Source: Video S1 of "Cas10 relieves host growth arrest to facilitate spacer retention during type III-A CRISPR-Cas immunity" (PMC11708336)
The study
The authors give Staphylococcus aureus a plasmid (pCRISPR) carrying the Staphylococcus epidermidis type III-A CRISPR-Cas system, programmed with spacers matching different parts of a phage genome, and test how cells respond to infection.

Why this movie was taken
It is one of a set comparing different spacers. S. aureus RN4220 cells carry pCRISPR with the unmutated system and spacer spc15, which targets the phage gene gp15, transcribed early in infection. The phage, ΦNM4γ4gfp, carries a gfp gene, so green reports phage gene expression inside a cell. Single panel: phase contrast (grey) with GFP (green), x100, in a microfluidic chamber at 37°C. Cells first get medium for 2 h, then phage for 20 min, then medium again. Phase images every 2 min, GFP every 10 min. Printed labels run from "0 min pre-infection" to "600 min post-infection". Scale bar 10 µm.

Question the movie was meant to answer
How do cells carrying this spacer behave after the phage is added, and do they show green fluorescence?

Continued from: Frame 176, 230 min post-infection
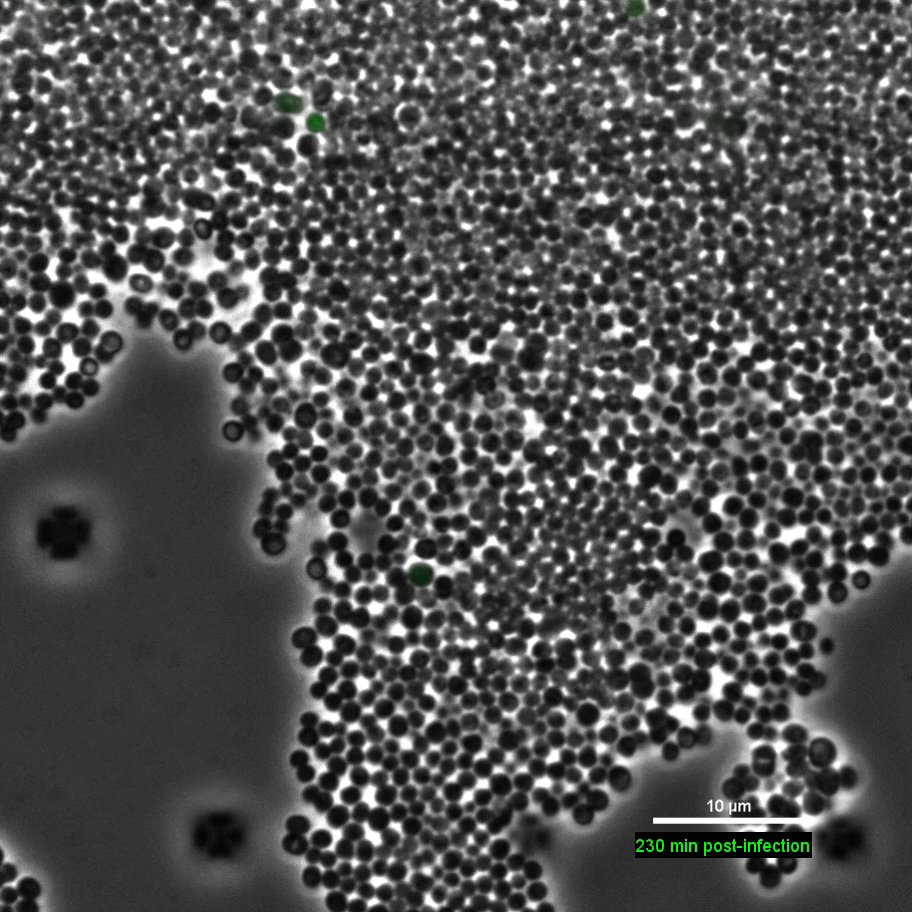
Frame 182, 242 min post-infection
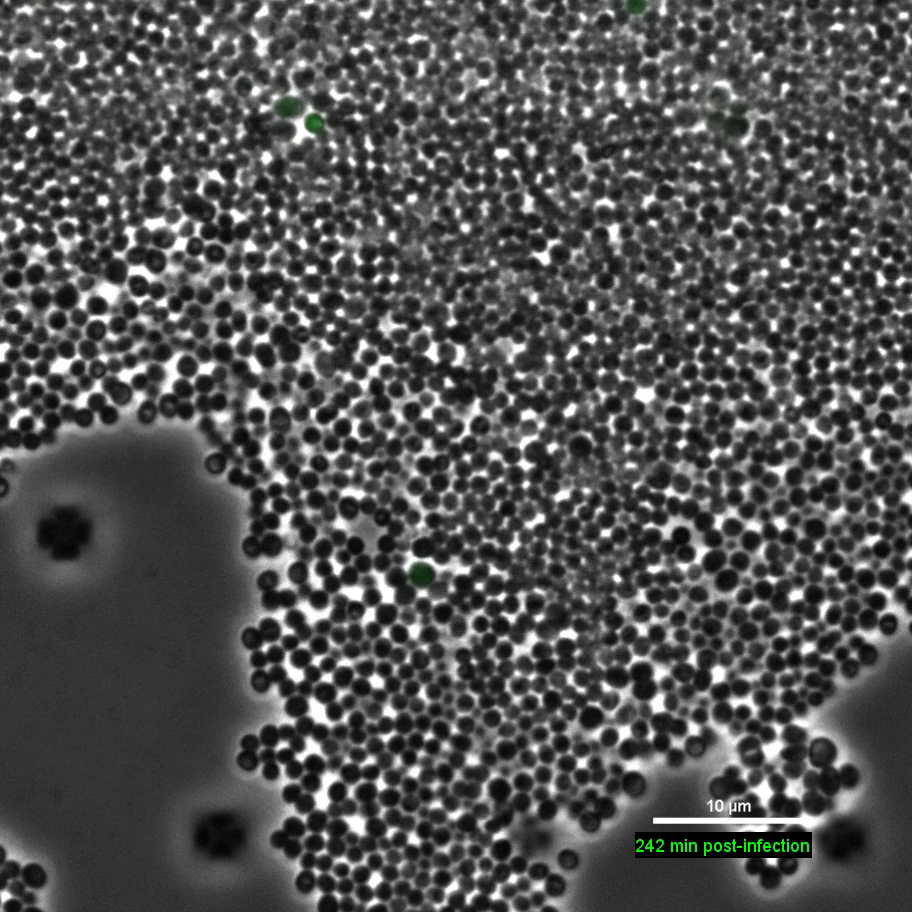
The recovered cells are still dividing, and their pressure now moves the colony front in slips as well as steady creep. The notch below the wall fills by about 6 µm in 12 minutes. A conspicuous step comes between 236 and 238 minutes, when a row of edge cells moves forward together and leaves a gap that following cells fill by 242. Probably crowded cells store compressive stress until adhesion or packing gives way, so this jump is movement rather than a burst of division. The central group's free edge advances about 3 µm, and a pair that separates from it near 234 minutes is quickly overtaken, supporting shedding as the source of free pairs.

In the packet by the support, small cells become more numerous while the septated member and the largest cell remain undivided, so arrest there belongs to individual cells rather than the whole packet. None of the GFP-positive cells divides, and no signal spreads from them, but the one in the central group brightens by about a quarter. It barely moves while the edge advances; being enlarged, it may be wedged in the chamber. Cells around them stay intact, so no new phage outbreak is evident.

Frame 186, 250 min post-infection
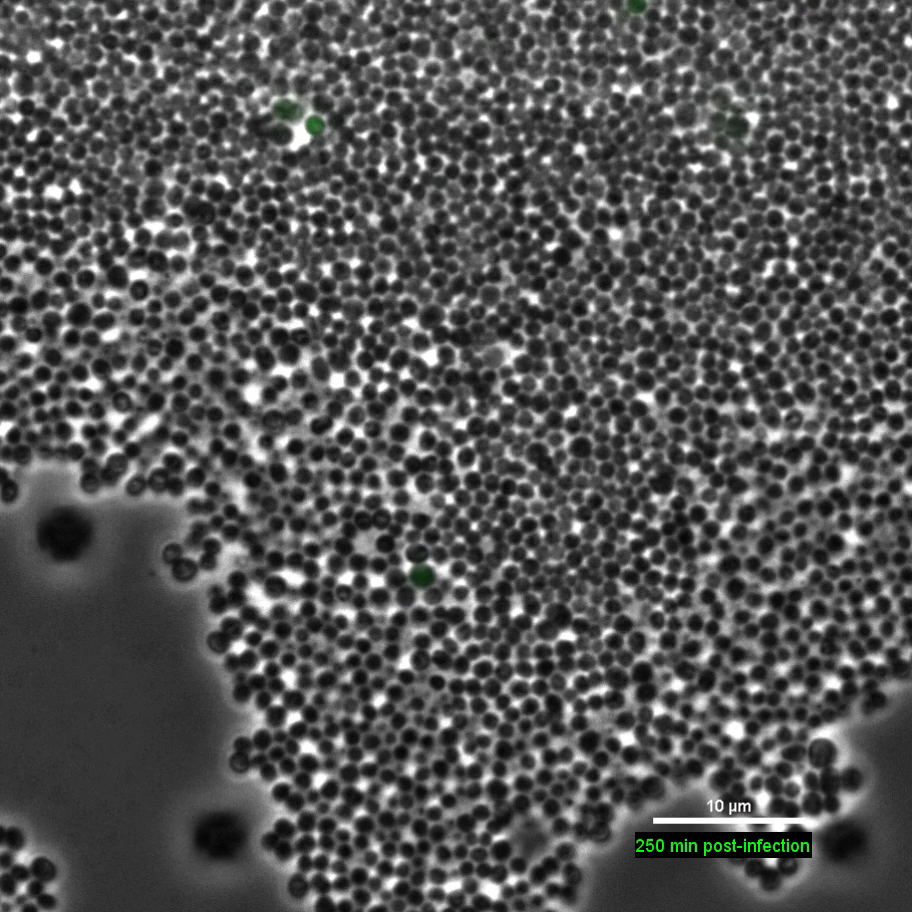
Cells still growing four hours after infection are pushing the colony outward, and the flow now separates mobile cells from anchored ones. The wall colony's front creeps about 4 to 5 µm in 8 minutes and the central group's free edge about 3 µm. Where they meet, a small cluster of edge cells juts out about 2 µm between 248 and 250 minutes. That is too fast for division alone, so it is probably another release of stored pressure.

The GFP-positive cells hardly move as neighbours stream past, and a cell-free gap persists beside the original one, like a wake. This extends the wedging idea to several of these cells: probably they swelled when division failed and are now gripped by the chamber, though sticking to a surface is possible. They stay intact without clear brightening or spread.

The advancing mass now packs against the packet by the support. Its largest member stays in place and undivided among smaller cells, consistent with lasting arrest of that cell.

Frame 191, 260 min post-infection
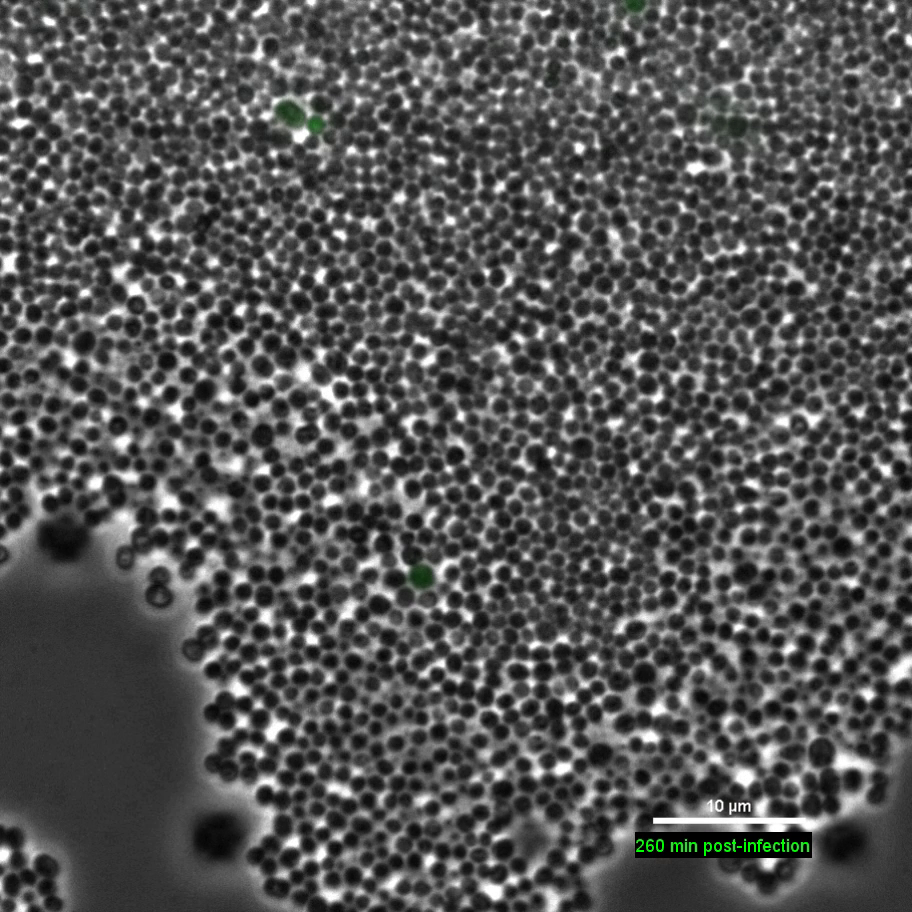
The recovered cells are still dividing, and their growth keeps pushing the colony outward. The front near the wall creeps about 3 µm in 10 minutes and reaches a chamber support, while the central group's free side advances about 2 µm. Without a sudden slip this time, steady division is enough to explain the movement. A loosely held edge pair turns as it is carried forward. Its ring-like, pale centres probably reflect tilt or focus, since neither cell empties.

The mass closes around much of the packet of large cells by the support, but its largest member stays about the same size and in the same place, as expected of lasting arrest.

The faint neighbour of the original GFP-positive cell looks clearer and larger by 260 minutes, suggesting modest GFP accumulation or swelling, though cell movement under the less frequent GFP image could contribute. Dividing cells partly fill the gap beside this pair. The other GFP-positive cells stay put, and no new focus or lysis follows, so phage expression remains rare.

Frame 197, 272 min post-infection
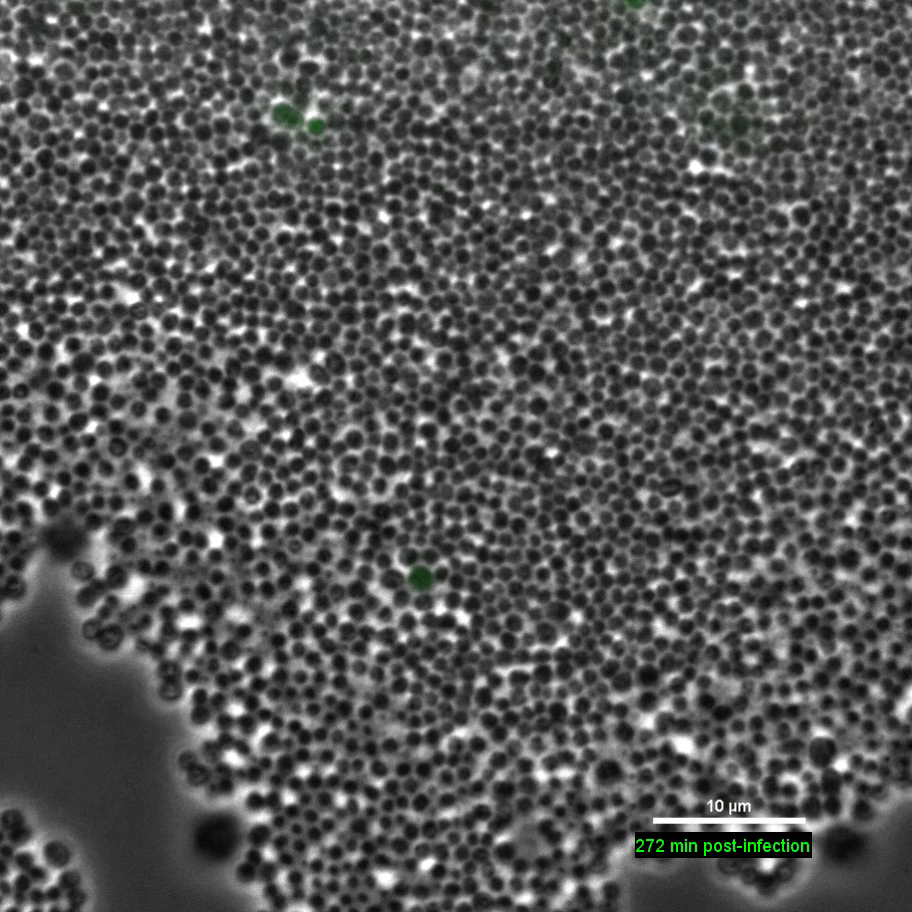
The recovered cells are still dividing, and their pressure drives the colony through the opening between two supports. The front there advances about 4 to 5 µm in 12 minutes, but only about 2 µm beside the lower support. It moves through successive small steps rather than one clear slip, so continuing growth is enough to explain the flow. The supports probably brace nearby cells while those in the opening move more freely. The separate group across the gap also spreads toward the mass. Ring-like cells ride along at the edge without fading, which supports tilt or focus rather than emptying.

The largest cell by the other support hardly changes as smaller neighbours pack around it, so its arrest persists. The GFP-positive cells also stay nearly fixed. The original looks somewhat dimmer and its neighbour now resembles two touching lobes; the enlargement I noted at 260 minutes may therefore be two cells or a partly divided one rather than swelling. No new bright cell or spreading lysis appears, so phage expression remains confined to rare cells.

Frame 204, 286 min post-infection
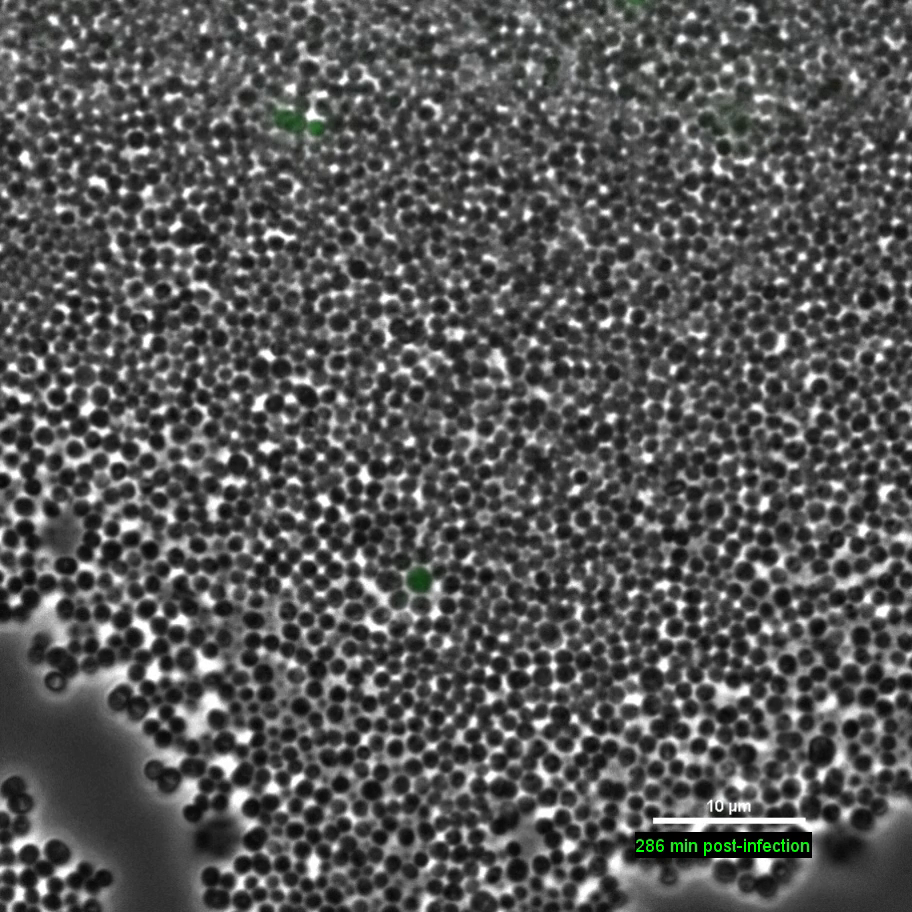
The recovered cells are still dividing nearly five hours after infection, and growth from both sides is closing the remaining channel. Cells in the opening between the two supports advance about 3 to 4 µm in 14 minutes, filling the notch below the upper support. Others round the lower support by about 3 µm, and the separate group opposite also expands. A ring-like edge cell rides forward about 4 µm without emptying, so it is probably raised or tilted rather than dying.

From about 280 minutes most cells near the front look darker and those deeper in the mass look finer and blurred. The support fades at the same moment, so this is mainly a focus change, not a mass change in cytoplasm or lysis.

The largest cell by the other support stays about the same size and in place, consistent with lasting arrest. The GFP-positive cells remain intact and nearly fixed. The one in the central group now shines about a third brighter than at 272 minutes and looks swollen, so phage genes are probably still being expressed there, though the focus change may add to this. A faint haze is slightly broader deep in the colony, but no distinct new GFP-positive cell appears there, so I see no clear spread of phage expression.

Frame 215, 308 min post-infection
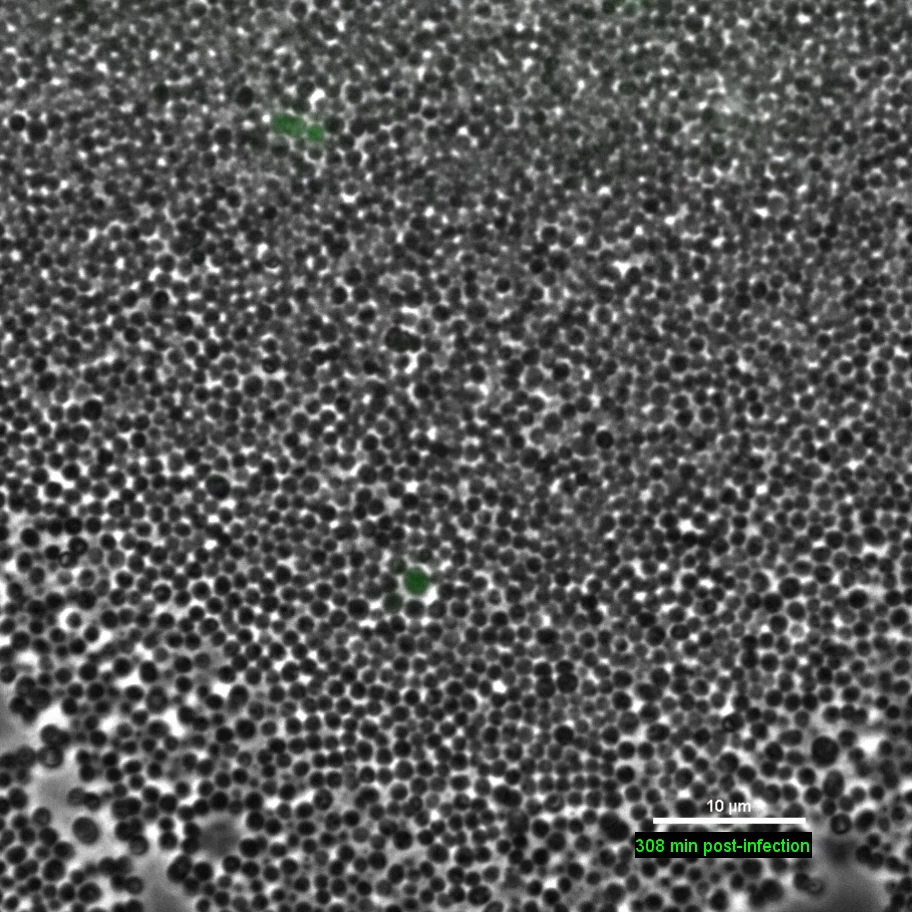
The recovered cells are still dividing five hours after infection, and growth from both sides has nearly closed the channel between the main mass and the separate group; only small cell-free pockets remain. A ring-like edge cell rides forward about 4 µm in 18 minutes, then almost 2 µm in the last four. That final rush is probably a modest slip of crowded cells into the remaining space rather than faster division. The edge cell does not empty, and a large pale-centred cell, probably shed, sits in the channel from about 296 minutes and is now almost enclosed.

The largest cell beside the support keeps its size and place while neighbours pack around it, so its arrest persists. The GFP-positive cells stay intact and nearly fixed, without clear brightening. The haze deep in the colony resolves into no distinct new cell, so phage expression still appears rare, although overlapping cells there would make weak signal or isolated lysis hard to see.

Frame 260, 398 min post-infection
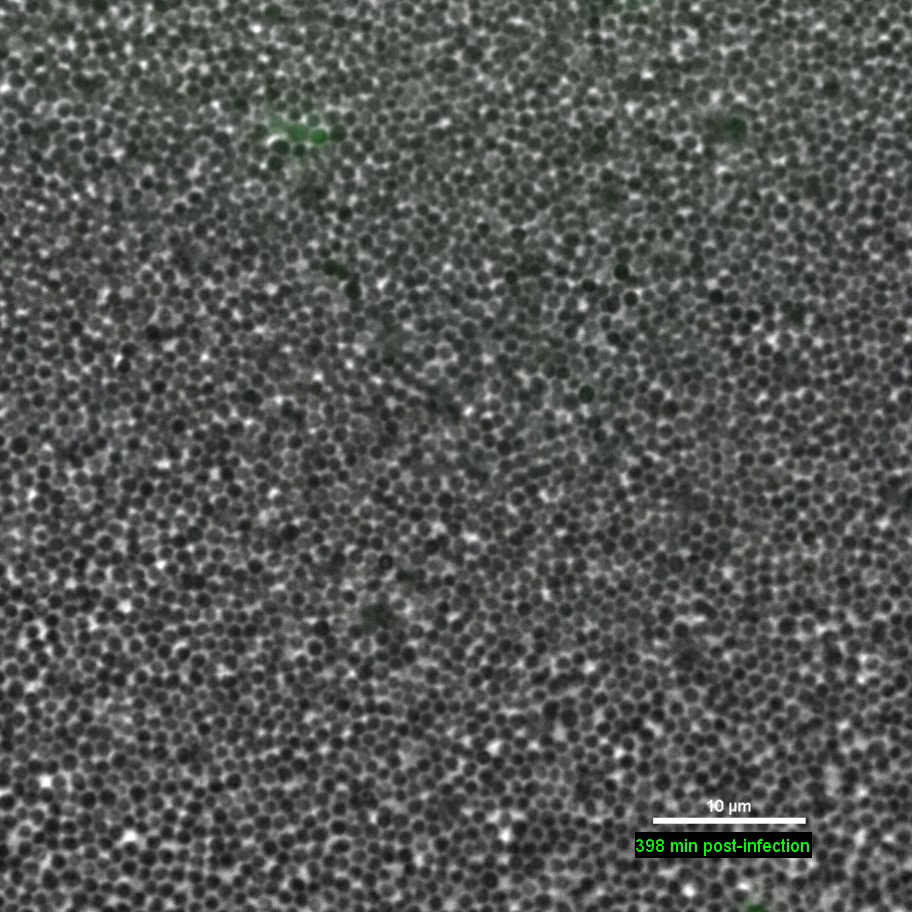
The recovered cells have run out of open space. They fill the last pockets almost completely by 324 minutes, and from about 352 minutes the layer is continuous. Further growth now shows as tighter packing: cells near the former channel look smaller and more uniform than at 308 minutes, probably because crowding and falling nutrients limit their size, although softer focus contributes. Cells deep by the wall largely hold their places from about 380 minutes, while those toward the former channel still rearrange, so jamming starts where the colony is oldest and densest. The largest arrested cell by the support can no longer be identified.

The swollen GFP-positive cell in the former central group is intact at 310 minutes, but by 312 its dark body has gone, leaving a phase-bright hole, and its GFP is lost by about 322. This was most likely abrupt lysis, though dislodgement is possible. Neighbours close the hole without lighting up, so no productive spread follows. The original pair persists, its fainter member growing diffuse.

Weak signal also appears in a cell near the lower edge from about 352 minutes and in an enlarged dark cell deep in the colony. The broader haze rises first where cells are densest, which suits stacked-cell background, and with no widespread lysis, immunity still appears to hold.

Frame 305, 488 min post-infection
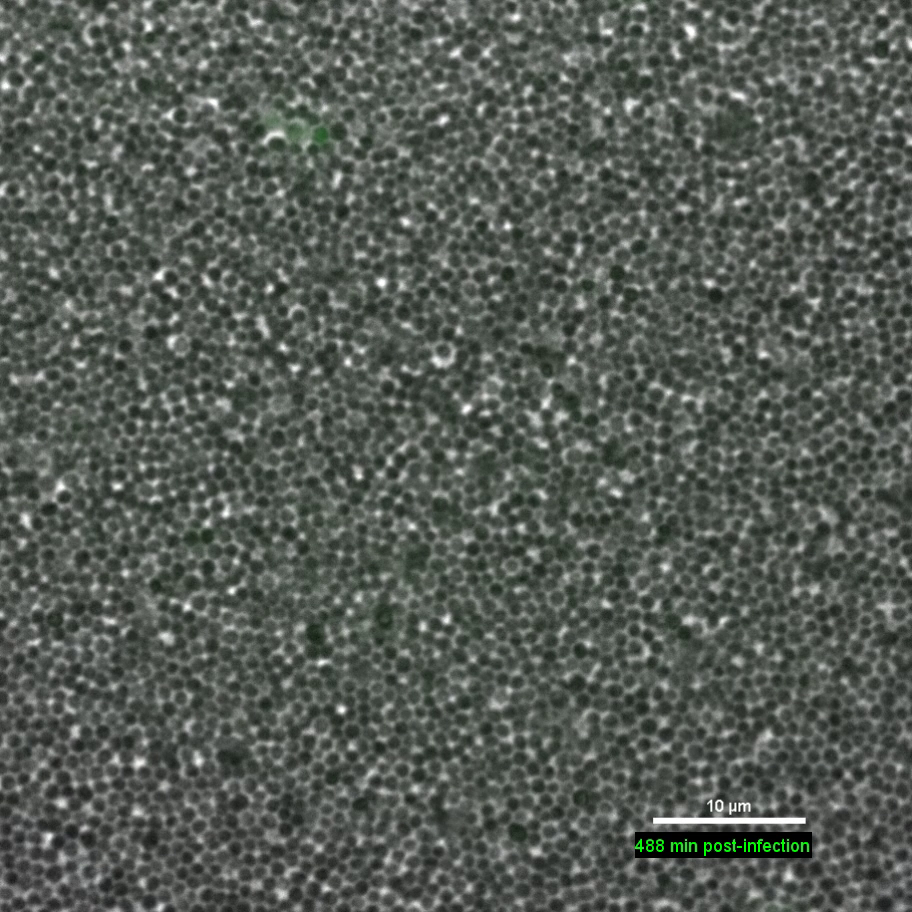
The recovered cells remain a packed, intact layer eight hours after infection, so immunity still protects the population, although net growth can hardly be read now. Cells deep by the wall keep their places throughout, while those in the formerly looser part of the layer still shift among their neighbours, less and less with time, and many look slightly smaller. Continued division under crowding, with surplus cells squeezed away, probably explains this, but nutrient-limited slowing would look similar.

The original GFP-positive pair stays in place; one member keeps a distinct signal while the other is diffuse beside a phase-bright spot, so it may be degenerating. The enlarged, weakly positive cell deep in the colony persists, and from about 428 minutes a second large, dark cell stands out nearby, probably another cell that grows without dividing. A faint positive pair also appears from about 444 minutes, possibly low phage expression.

The broad haze strengthens smoothly across cells without bright foci and spreads into the looser region as it packs. A similar haze appears in the companion movie of cells with inactive Csm6 once they fill the field, so autofluorescence or scattered light from stacked cells explains it better than infection spreading. One ring-like pale cell, visible from about 428 minutes, may be dead, but no lysis zone opens around it.

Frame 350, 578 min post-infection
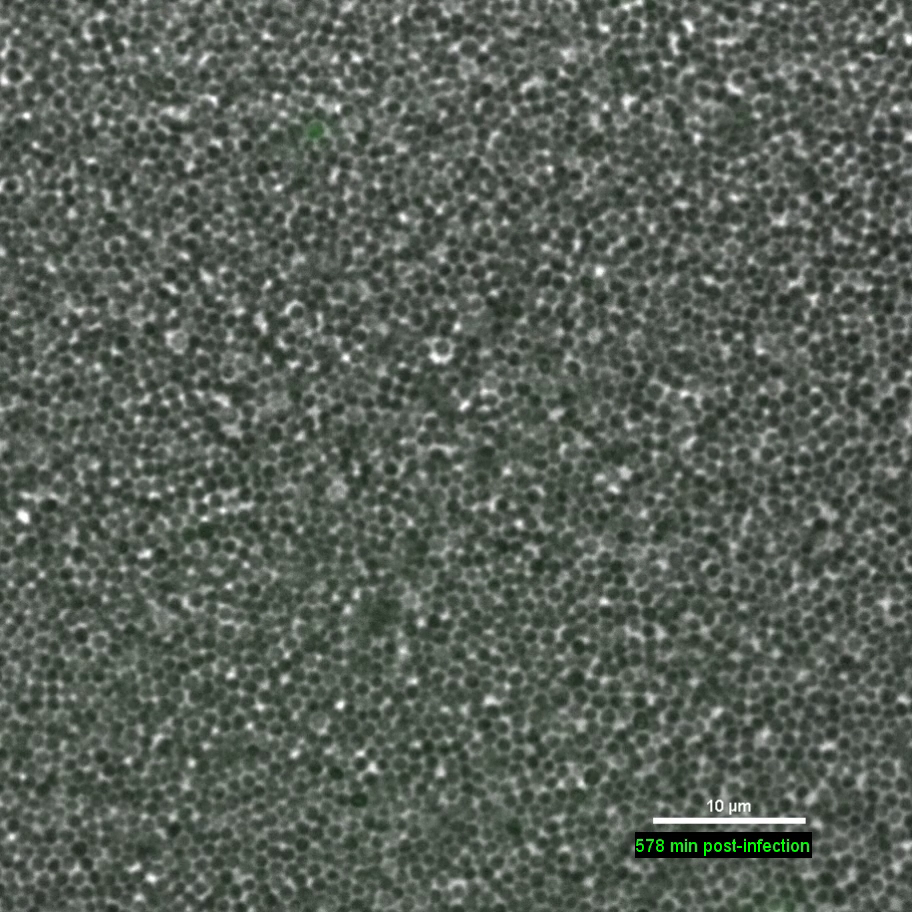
The immune population stays intact almost ten hours after infection, but its growth now seems to be stalling. Up to about 532 minutes, cells in the formerly looser part of the layer still shift and become smaller and more uniform, as if packing continues. From about 548 minutes most keep the same neighbours and positions. Probably they are jammed and short of nutrients or space, though slow division balanced by cells being squeezed out would look similar. A second CRISPR-induced arrest is less likely, as no new GFP outbreak precedes it.

In the original GFP-positive pair, the diffuse member is gone at about 510 minutes, leaving a bright gap that neighbours fill by about 516, which supports degeneration or lysis; its partner dims only slowly and persists. The second large, dark cell deep in the colony loses its outline by about 520 minutes, through lysis, displacement or burial, while the weakly positive one near it keeps a faint ring to about 540. One cell turns pale from about 518 minutes, probably an isolated death, and its neighbours remain intact. The haze extends smoothly into newly tightened areas, favouring background from dense cells over spreading phage expression.

